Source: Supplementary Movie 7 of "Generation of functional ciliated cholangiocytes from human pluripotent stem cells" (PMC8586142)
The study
The authors differentiate human pluripotent stem cells into cholangiocytes, the epithelial cells that line bile ducts, and test how mature the cells are. In the body, cholangiocytes carry primary cilia thought to sense bile flow, and calcium signalling is one of the functions tested.

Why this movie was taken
It belongs to the tests of calcium signalling under fluid flow. Cholangiocytes were made from a human embryonic stem cell line carrying the calcium sensor GCaMP3 (green, brighter when intracellular calcium rises). Cysts grown from them were plated in a fibronectin-coated flow chamber 2 days earlier, where they attach and spread as a monolayer. The cells are in Tyrode buffer, and a peristaltic pump moves fluid over them. Single-panel confocal view; the printed clock runs from 0:00 to 9:59, apparently min:s. The flow rate, the moments when flow starts or stops, and the scale are not given for this movie. A companion movie films differently treated cells under flow.

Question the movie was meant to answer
Does the calcium signal in these cells change or stay the same when fluid is moved over them, and if it changes, when and where?

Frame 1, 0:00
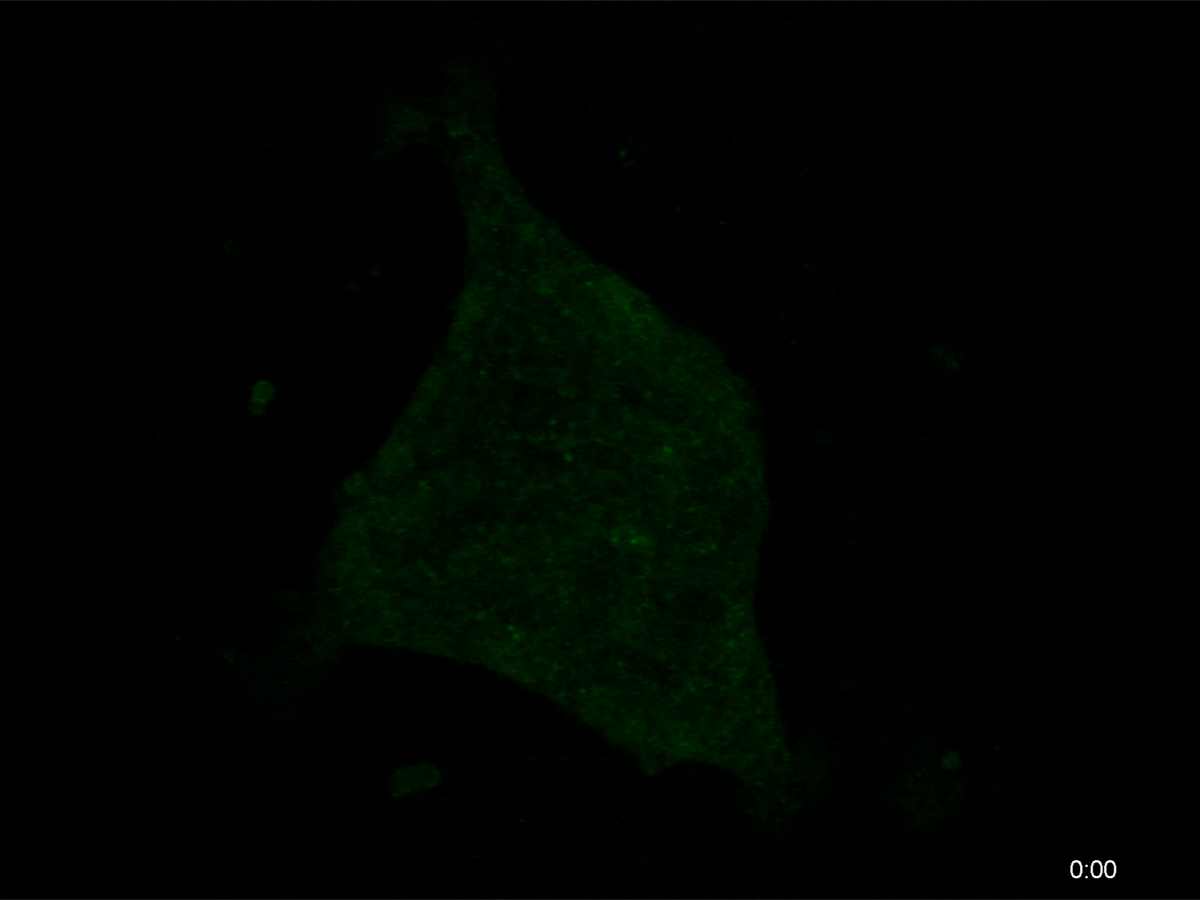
Cholangiocytes derived from human embryonic stem cells have spread from a cyst into a cohesive island on fibronectin, turning the once-enclosed apical surface toward the fluid, if they have kept normal polarity. In bile ducts, that surface carries primary cilia. In rodent cholangiocytes, bending of the cilium by flow has been linked to calcium entry through the polycystin-1/polycystin-2 complex, amplified by release from the endoplasmic reticulum, although the cilium's role as a calcium-based flow sensor is debated. Shear could also act without cilia, through ATP release and purinergic receptors or through stretch-activated channels. GCaMP3 reports the calcium rise itself, not its route, and no cilia are labelled here. The experiment asks whether moving buffer over these cells raises their calcium.

At the start the island appears to be at low calcium: GCaMP3 is dim and fairly even, with no cell or group standing out as active. The small brighter specks are more likely reporter aggregates or vesicles than calcium events, which one frame cannot settle. Individual borders are hard to resolve. The smooth, inward-curving margins between drawn-out corners suggest a contractile sheet pulling on a few firm adhesions. Whether flow has begun is unknown, so this is a starting level, not necessarily a no-flow baseline.

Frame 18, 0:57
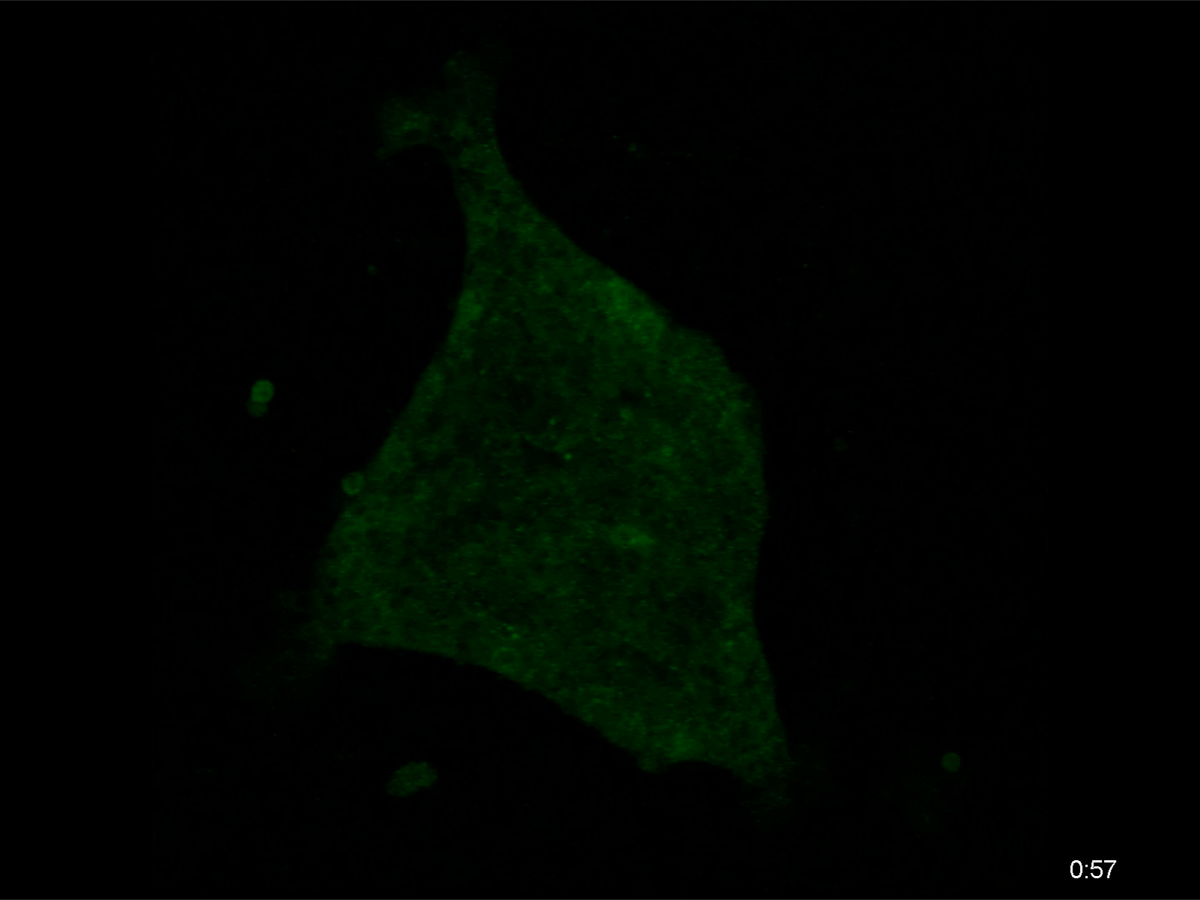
The cholangiocytes begin to raise their calcium together late in this minute, shortly after buffer appears to start moving. GCaMP3 is flat until about 0:36, lifts clear of its starting level by 0:47 and reaches about 1.4 times that level by 0:57, with no wave or initiating group. The first rows of drifting particles pass at 0:30, when a fixed fragment beside the island also disappears, so flow probably began near then and the response lags it by roughly 15 seconds. That delay would suit a signal that has to build up, such as released ATP or slow calcium entry, better than direct opening of many channels at once. Detached rounded bodies brighten too, one lobe of a pair almost doubling. If they are living cells they may be responding as well. Faint out-of-plane patches dim from about 0:30 and fine grain softens, so focus shifts slightly.

Before flow, a small irregular patch in the narrow neck brightens by 0:07, stays in place and fades by about 0:20. It is probably a spontaneous calcium transient in one or a few cells. Many bright specks hold their positions, supporting aggregates or vesicles. The island's outline barely changes.

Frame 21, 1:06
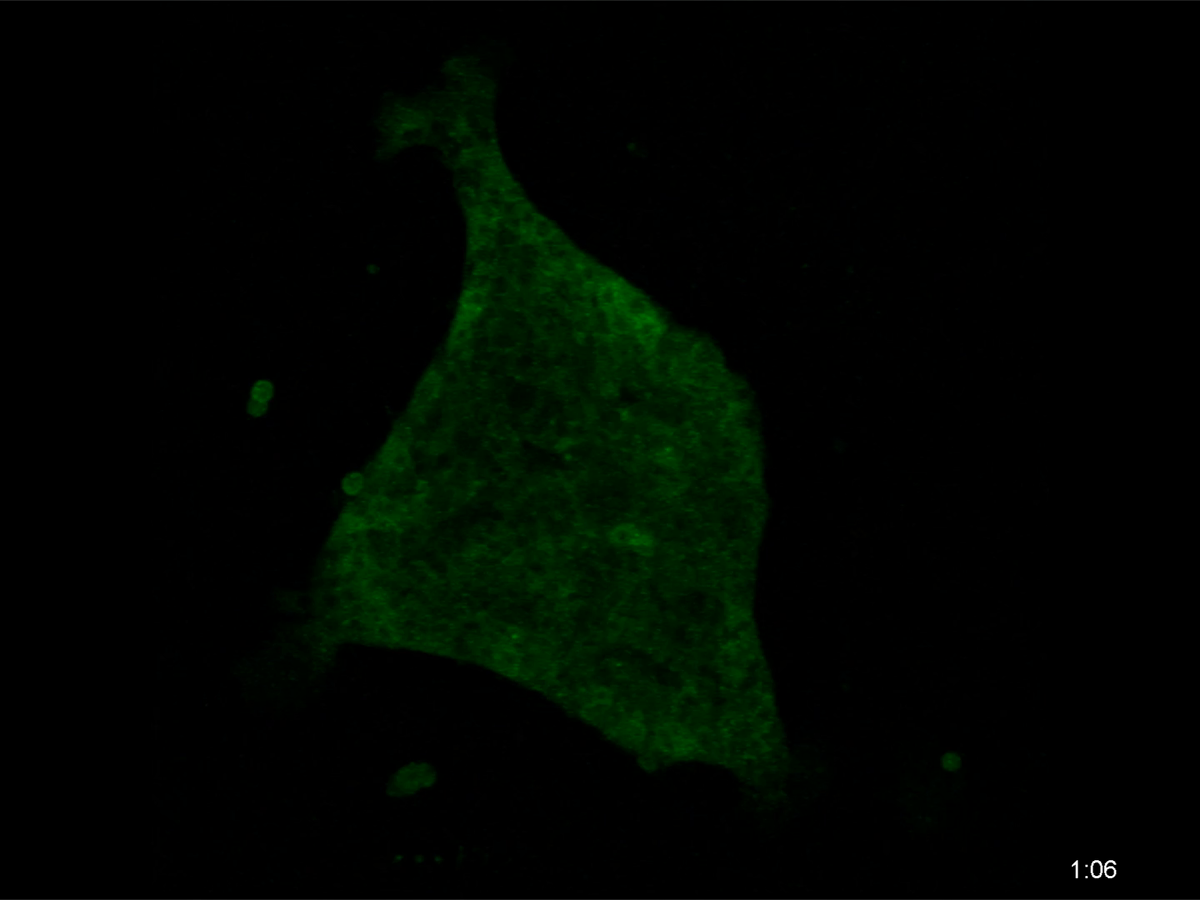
The cholangiocytes keep raising their calcium as buffer passes over them. GCaMP3 climbs from about 1.4 to nearly 1.9 times its starting level in nine seconds, a steep shared rise. Evenly spaced rows of dots continue in the fluid at 1:00, 1:03 and 1:06, as expected when a drifting particle is caught several times while one frame is built up.

Every part of the sheet gains, the neck, shoulder and side margins proportionally more than the centre. Such a broad rise fits flow-stimulated entry or ATP signalling beginning in many cells together. No wavefront or isolated cell-sized spike appears, so no initiating cell can be identified.

Focus is drifting a little: dark round areas, probably nuclei that exclude the sensor, become clearer while a central speck fades. Yet a fixed fragment beside the neck keeps its brightness, so focus or illumination is unlikely to produce most of the rise. Detached bodies also brighten, more like cells responding than debris. The uneven gain could still partly reflect thickness or sensor level.

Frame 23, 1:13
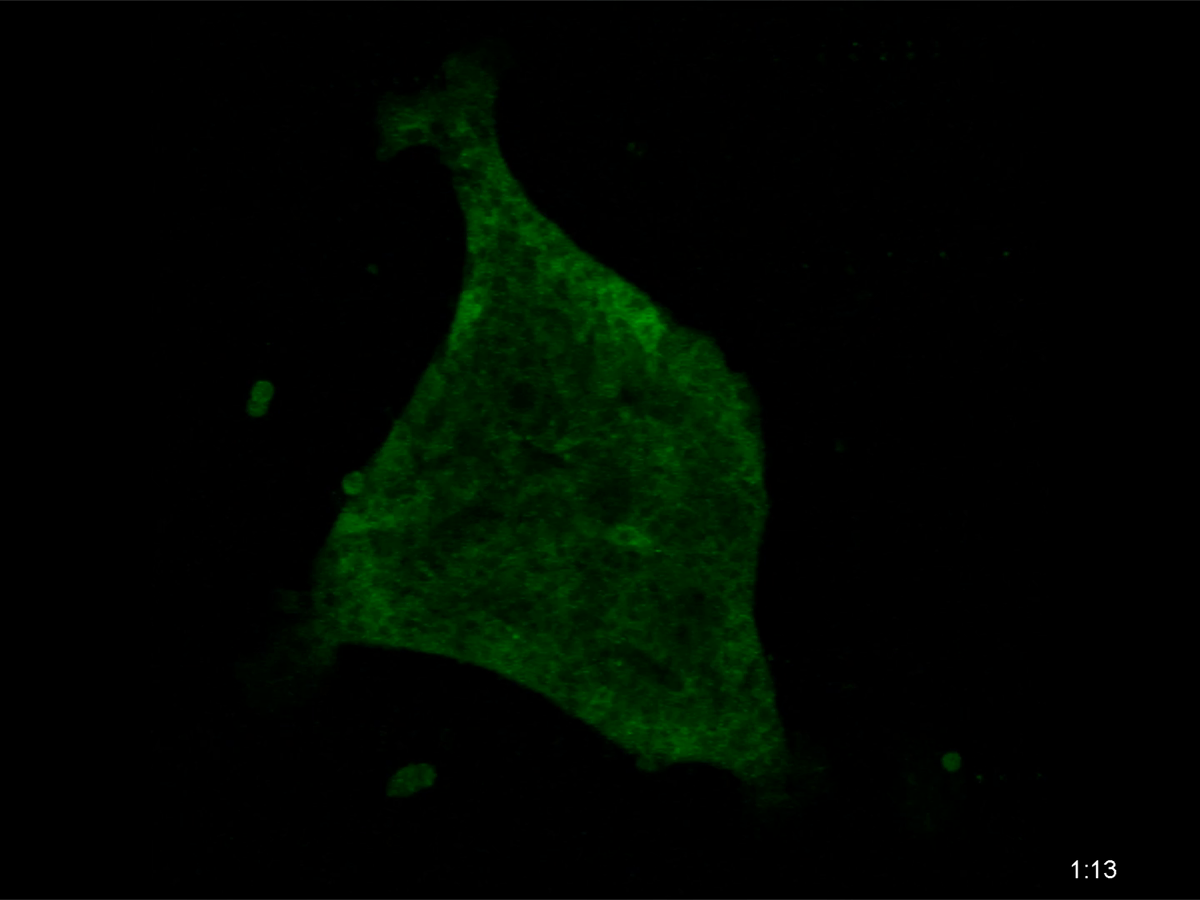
The cholangiocytes are now in the steep part of their calcium rise, climbing in every region but by different amounts. By 1:13 GCaMP3 is about 2.3 times its starting level. The neck, the shoulder below it and the side margins gain most in this step, and the centre gains less but clearly. Detached bodies brighten as well, each to a different degree, which suggests living cells with their own responses. Focus is still shifting, since the central ring-like structure changes shape and cytoplasmic texture sharpens, but the island's outline holds.

The brightest patch, on the shoulder, ends abruptly against dimmer neighbours, perhaps at a cell border, which would mean some cells respond more than others. It was already slightly brighter at the start, so higher sensor content or thickness could exaggerate its gain. No front spreads from it. The graded climb over tens of seconds fits sustained entry or ATP signalling building in many cells better than one sharp synchronous store-release spike, but GCaMP3 cannot tell these apart.

Rows of drifting particles now appear on several sides of the island, supporting ongoing flow.

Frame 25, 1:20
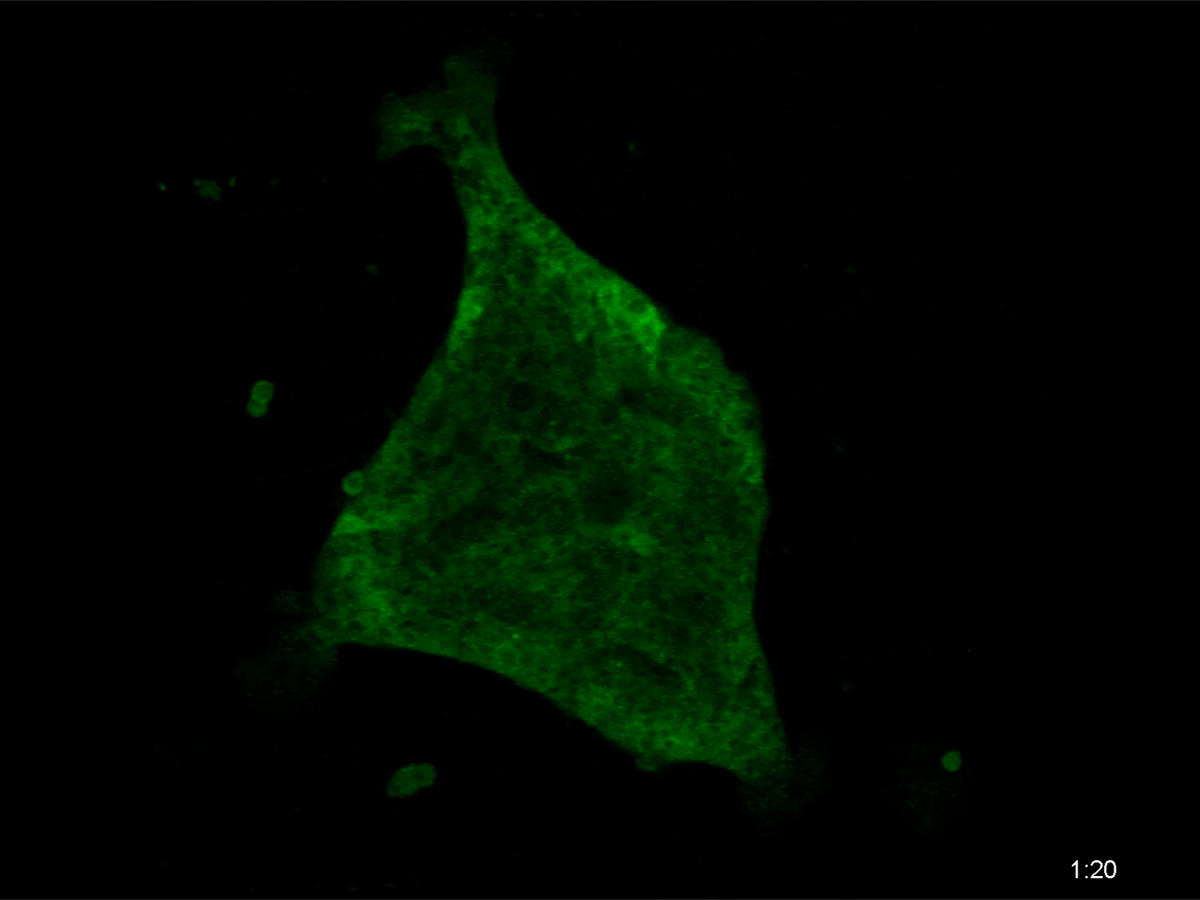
The cholangiocytes keep climbing steeply in calcium, and the rise remains graded and patchy. From 1:13 to 1:20 GCaMP3 goes from about 2.3 to 2.7 times its starting level, gaining most in the shoulder, the opposite margin and the side near the lower corner. The centre gains by a smaller but definite step. The shoulder patch now shows dark round gaps, probably nuclei, within bright cytoplasm. It therefore probably spans several cells, and its edge against dimmer neighbours stays fixed. A wave passing from the patch should move that edge, so cells here more likely differ in sensitivity, sensor content or thickness.

The imaging plane is still shifting: nuclear outlines sharpen, the central ring blurs into a patch, and the rounded body on the margin becomes a hollow ring. Most detached bodies also brighten, though one lobe of the upstream pair has levelled off while the lobe touching it still climbs. Focus would hardly treat touching lobes so differently, so these are probably cells with separate calcium responses. A new clump with a row of dots beside the neck fits continuing flow.

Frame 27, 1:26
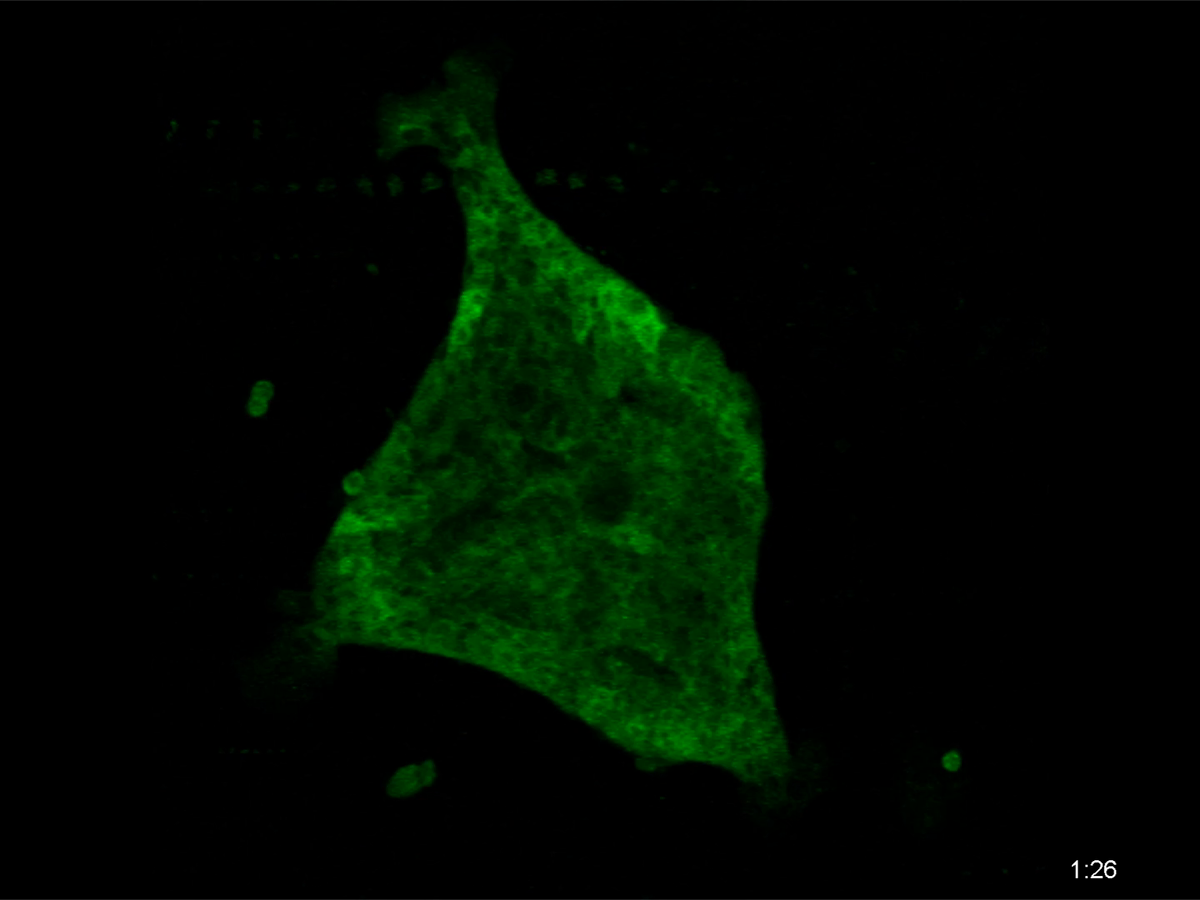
The cholangiocytes take another large step up in calcium. GCaMP3 passes three times its starting level by 1:26, with gains in the neck, the shoulder, the opposite margin and the lower margin. The centre also rises, by less. Cells on the inner side of the shoulder patch brighten, forming a bounded tongue toward the interior, while the patch's border with its dimmer marginal neighbours holds. A few adjoining cells may be joining late, through their own slower response or a local signal such as ATP or gap-junction coupling. No travelling wave is visible.

Most detached bodies brighten too, while the upper lobe of the upstream pair stays level. If they are cells, a signal reaching all of them through the fluid, or shear on each, would explain this without contact with the sheet. Sharper nuclear gaps show the plane is moving.

A clump resting beside the neck through 1:23 is gone at 1:26, with clump-like dots strung along its level across the neck toward the shoulder side. Flow probably swept it off in that direction, though a stronger flow cannot be inferred from one detachment.

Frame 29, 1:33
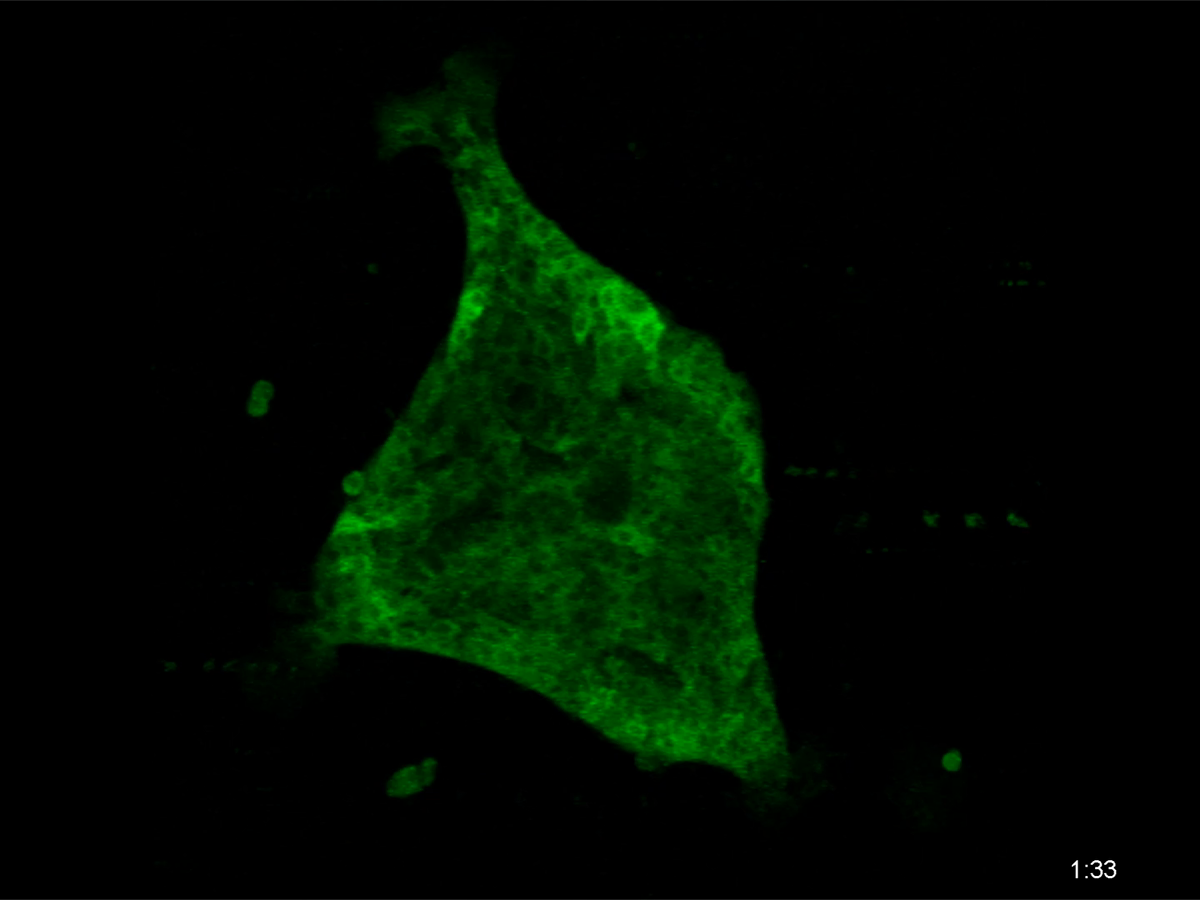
The cholangiocytes are still raising their calcium, though the climb is beginning to slow. GCaMP3 goes from about 3.2 to 3.5 times its starting level by 1:33, with no wave. Entry or release still outpaces removal, but the balance is closing. GCaMP3 also resolves into rings of cytoplasm around dark nuclei in the shoulder, neck and side margins. The rounded body on the margin fills in over the same interval, so a focus shift probably explains some of the sharpening, but the gain spans regions that do not sharpen.

The sharper view shows that the shoulder patch is made of many small cells. One bright ring at its inner edge lies against much dimmer neighbours, and the tongue keeps its boundary. This supports stable cell-to-cell differences, in calcium response, sensor content or thickness, over a signal spreading freely through the sheet. A few cells near the lower margin stand out at 1:30 and less so at 1:33, too little to call a transient.

Fresh particle rows at 1:30 and 1:33 indicate continuing flow.

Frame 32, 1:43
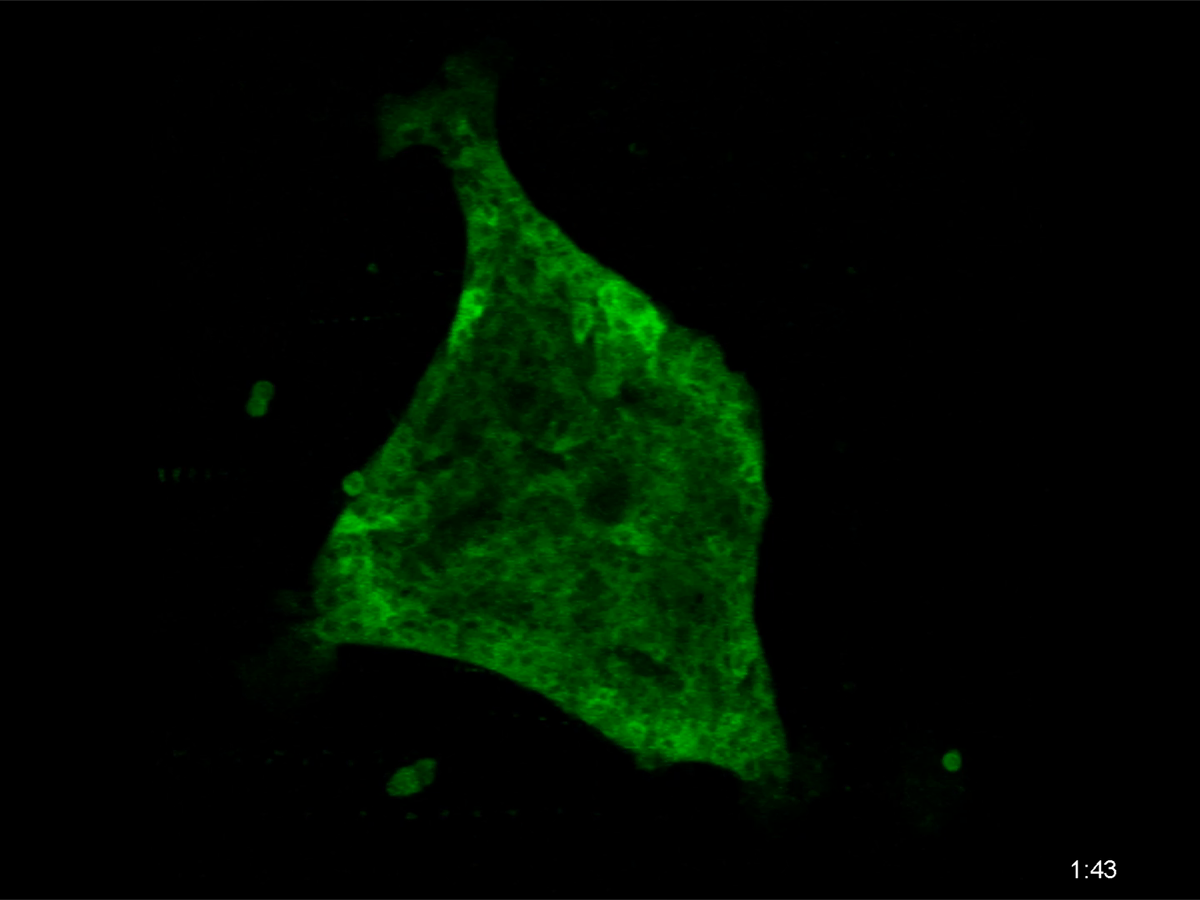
The cholangiocytes approach the top of their calcium rise. GCaMP3 reaches about 3.8 times its starting level by 1:43, and the increments shrink as entry or release comes into balance with pumping. The neck, the lower margin and the side margins still gain, and so, more slowly, do the centre and the shoulder patch. The patch, its inward tongue and the bright ring at its inner edge keep their boundaries. The whole sheet is therefore nearing its peak together, with no wave or single-cell spike linking regions.

Some of the visible detail is focus. Along the lower margin GCaMP3 now outlines rows of small cells as cytoplasmic rings around dark nuclei, and the rounded body on the side margin goes from filled to hollow by 1:36. The centre stays comparatively dim, with dark hollows that keep their places and so are probably folds, gaps or cells out of the focal plane, not cells losing calcium.

Particle rows continue at every time point, so calcium is still at its highest more than a minute after they first appeared, a slow response compared with a brief spike.

